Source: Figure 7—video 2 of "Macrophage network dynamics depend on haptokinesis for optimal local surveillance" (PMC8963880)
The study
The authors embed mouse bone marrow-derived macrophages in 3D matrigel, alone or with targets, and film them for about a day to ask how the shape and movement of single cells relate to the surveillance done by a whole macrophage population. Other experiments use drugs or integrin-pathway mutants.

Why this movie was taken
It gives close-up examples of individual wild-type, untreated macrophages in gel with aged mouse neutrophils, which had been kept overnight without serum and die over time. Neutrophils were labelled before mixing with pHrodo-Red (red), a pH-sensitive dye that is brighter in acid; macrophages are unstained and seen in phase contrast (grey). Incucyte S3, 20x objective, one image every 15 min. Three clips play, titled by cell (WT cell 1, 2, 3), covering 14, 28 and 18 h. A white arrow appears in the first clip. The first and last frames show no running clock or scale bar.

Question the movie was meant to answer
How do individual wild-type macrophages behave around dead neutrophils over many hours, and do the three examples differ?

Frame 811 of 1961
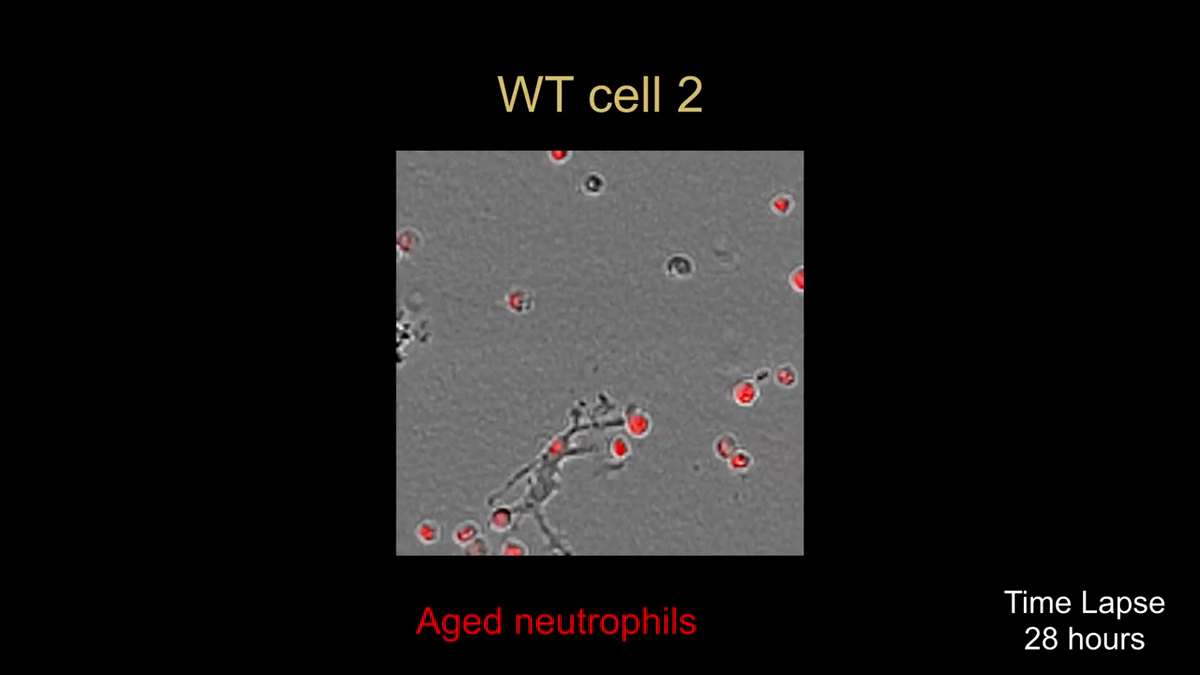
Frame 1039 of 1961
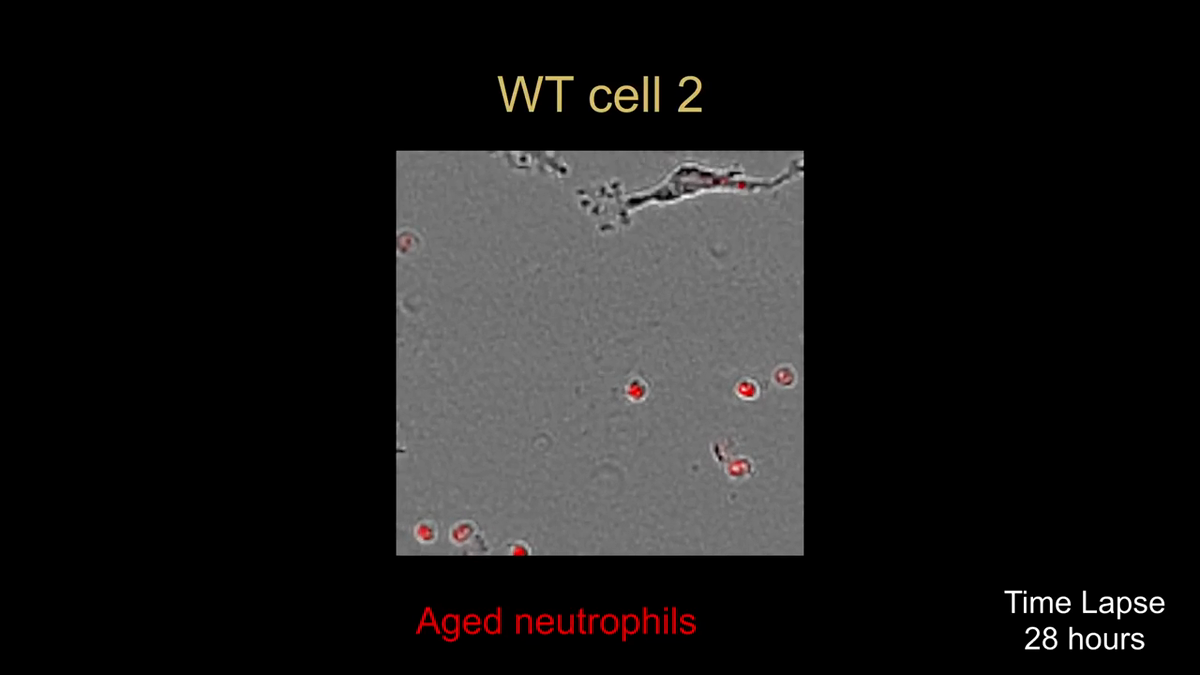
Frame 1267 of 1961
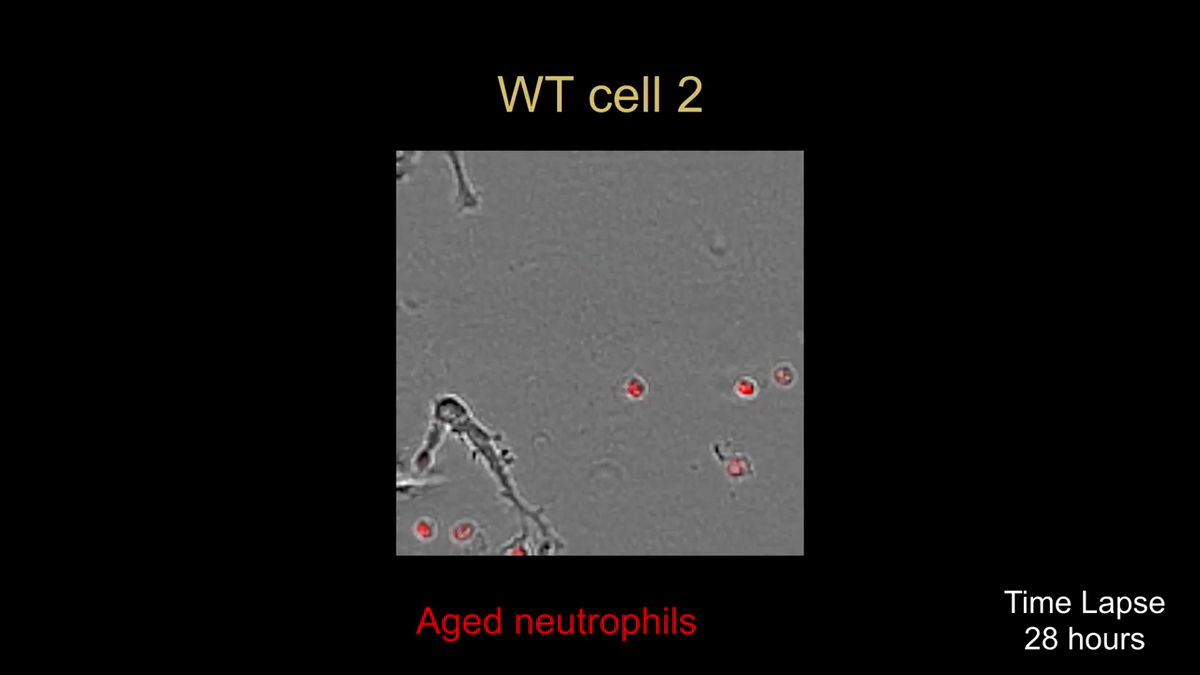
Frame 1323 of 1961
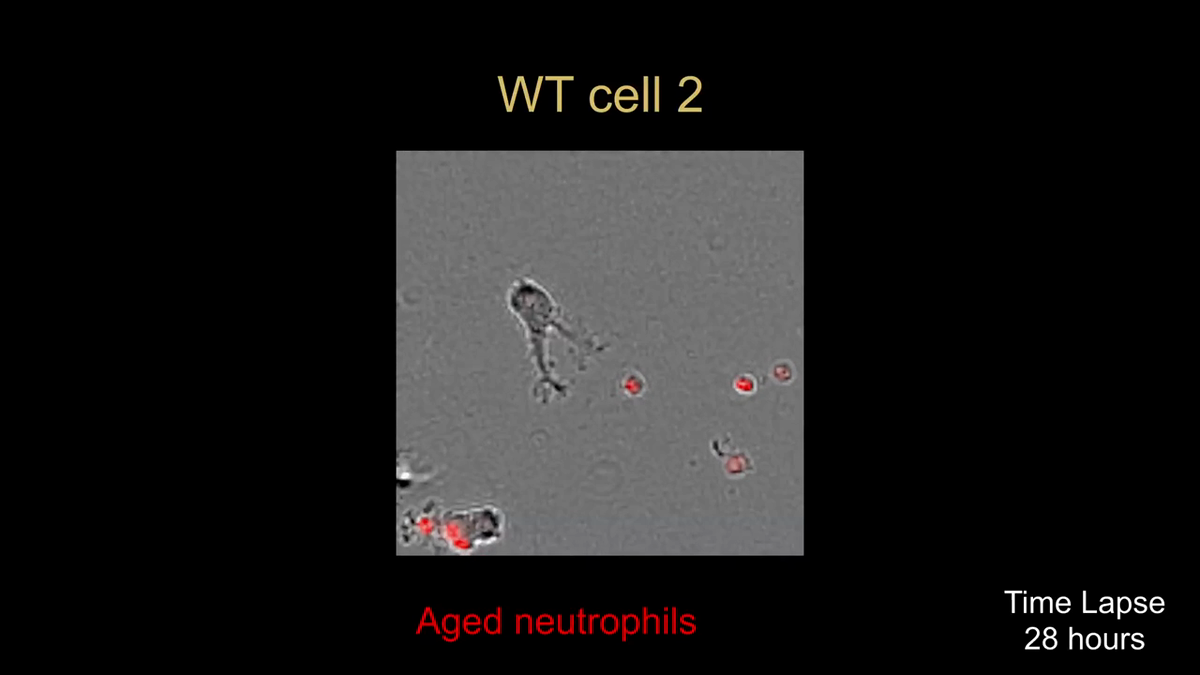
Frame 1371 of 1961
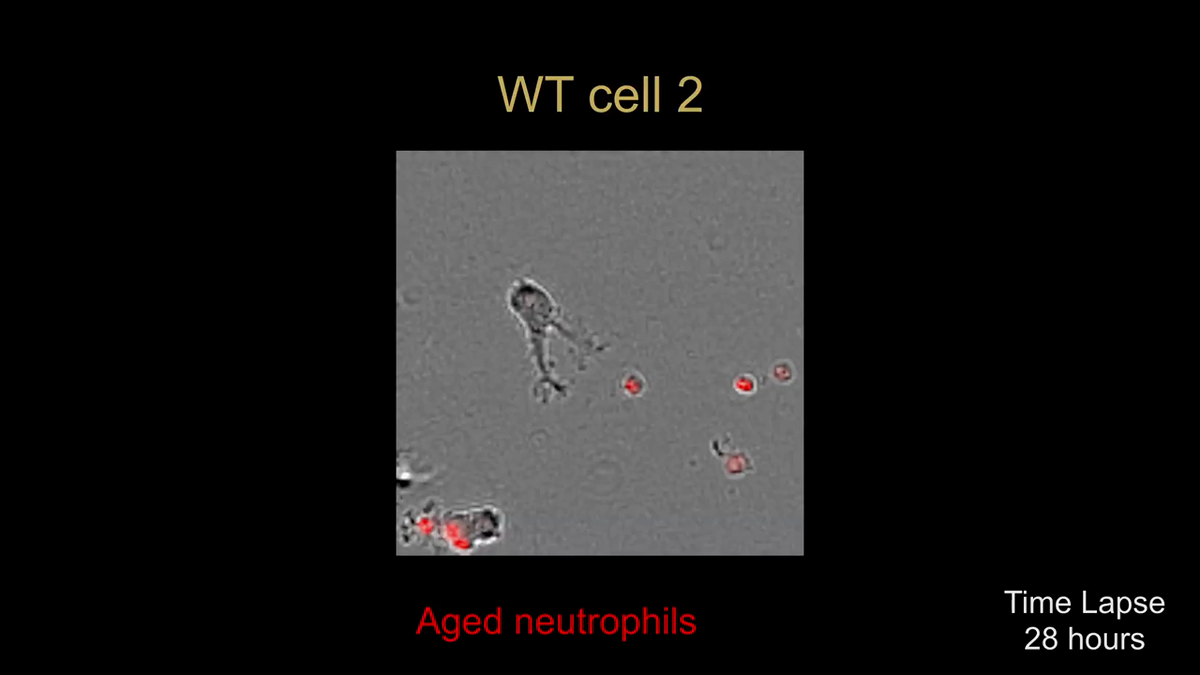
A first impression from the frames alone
A corpse is touched, dragged, released and never eaten. The macrophage takes one pair member into its body but only shifts the other by about a corpse diameter, then leaves it. That corpse stays bright and free to the end of the clip, although macrophage arms come near it again (1091, 1299-1323). The same macrophage goes on to eat more distant targets, so neither reach nor appetite explains the refusal. It suggests a checkpoint after binding, such as weak bridging, a 'don't-eat-me' signal, or uneven phosphatidylserine exposure between neighbouring corpses. Depth is hidden, so how firm the contact was is uncertain.

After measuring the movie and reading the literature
One neutrophil held, dragged, then left uneaten
In one filmed event a macrophage ate one of two neighbouring aged neutrophils, which had just shrunk, but held, dragged and released the other, which was still full size and shrank in the same way only about three hours later.

The event is real, and there is one of it. In clip 2 the arrowed macrophage reaches both members of a pair of aged neutrophils at about 6.5-7 h. Within an hour the lower one is inside it. The upper one shifts about 20 pixels in one interval, stays against the cell for about 2.5 h and is left. Its net shift is about 30 pixels, more than one diameter. It is not eaten in the remaining 18 h, but the later approaches do not visibly touch it, so the record holds one refusal.

What explains it is not settled: there is no viability or phosphatidylserine marker, and depth is hidden. The one population test I could run went against my preferred idea. In the whole-field movie small or dim spots did not disappear faster than large or bright ones; the ratio was 0.5-0.78. Debris, focus and brightening after uptake confound it, but it gives no support.

The idea is that the two neighbours were at different stages of dying. The eaten one had abruptly lost a third of its red signal before the contact that led to uptake, and had been left alone when touched earlier at full size. The spared one was full size throughout contact and shrank only about 3 h after release, with no macrophage beside it. So it may not have been a finished corpse when refused.

In the close-ups, 3 of 4 neutrophils touched at full size were not taken at that stage; the fourth was. Shrinkage could be timed in 7; 4 were eaten, all afterwards, and 3 were never eaten. These counts are small and scored by eye. A neutrophil of shrunken size in clip 1 was touched for about 2.5 h before being eaten, and a case I first counted proved to be probably two overlapping cells, so I removed it. Plain choosiness among many targets is nearly as likely.

The first reader's checkpoint after binding (CD47, bridging, uneven phosphatidylserine) is neither shown nor excluded; differing death stage could act through the same signals.

All Figure 7 images were viewed. The spared neutrophil is visible but unnumbered at 8:30, and the passages read do not mention contact without uptake. Stage-dependent uptake is known in bulk assays, and contact without engulfment in overburdened fly macrophages. What remains new is one well-timed example. The Itgb1-/- movie was opened but not scored. Annexin V plus a viability dye, with every contact followed in confocal depth, would decide it.

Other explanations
1. Ordinary choosiness or competition for attention (about 32%): the cell takes some targets and moves on. For: the video 1 test shows no stage effect in the expected direction; a shrunken neutrophil at C was also touched for about 2.5 h before uptake. Against: B was pulled while A was eaten within an hour.

2. Weak contact or different depth (about 14%). For: single 2D plane; the step at i40-41 after the body left suggests gel or tether coupling. Against: B moves about 20 px just as the macrophage engages.

3. Intrinsic checkpoint such as CD47, bridging or patchy phosphatidylserine, independent of death stage (about 8%). For: binding without uptake. Against: no marker was measured; B later changed state, so the neighbours need not be fixed in kind. Not excluded.

4. Encoding, splice, bleaching or drift (<1-2%): continuous images and flat reference.

5. Another cell moved B: not seen.

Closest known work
Nearest opened: PMC4047901 (passages). Dying Jurkat cells shrink as they progress, and a serum-processed C1q-positive late subset is taken up far more by human monocytes. Same: uptake depends on stage of death. Differs: cell line, bulk, serum-dependent. Left as new: one filmed touch-drag-release with the neighbour's and target's shrinkage timed.

PMC7612538 (passages): overburdened fly macrophages struggle to engulf necrotic debris despite touching the wound. Same: contact without engulfment. Differs: fly, debris, burden.

PMC10952863 (passages): fly review; no single-target release found.

PMC8963880 (source, opened): event visible, not described.

PMC6396166 (abstract only): mouse bone marrow macrophages eat apoptotic and necrotic thymocytes equally.

PMC6220184 (abstract only): some viable cells are apparently protected from engulfment despite an eat-me signal.

Memory lead only, not found by search: CD31-mediated detachment of living leukocytes from phagocytes; it may be the closest precedent.

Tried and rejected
- First view_frames crops missed the panel; redone.
- Neutrophil C in clip 1 was first counted as shrinking then eaten; close inspection shows probably two overlapping cells, so it was removed.
- 'Only shrunken neutrophils are eaten': not supported by Fig 7-video 1 (small/large ratio 0.56-0.63; 0.5-0.78) and contradicted by Top in clip 1.
- The automatic drop detector found 27 abrupt drops among 448 tracks, median ratio 0.63. Abrupt dimming therefore occurs elsewhere, but whether it precedes uptake was not established.
- The moved-then-rest detector gave 23 hits among 418 long tracks. Of 10 displayed, several were neutrophils inside macrophages or drift, so no frequency is given.
- Eight literature searches found no exact match.

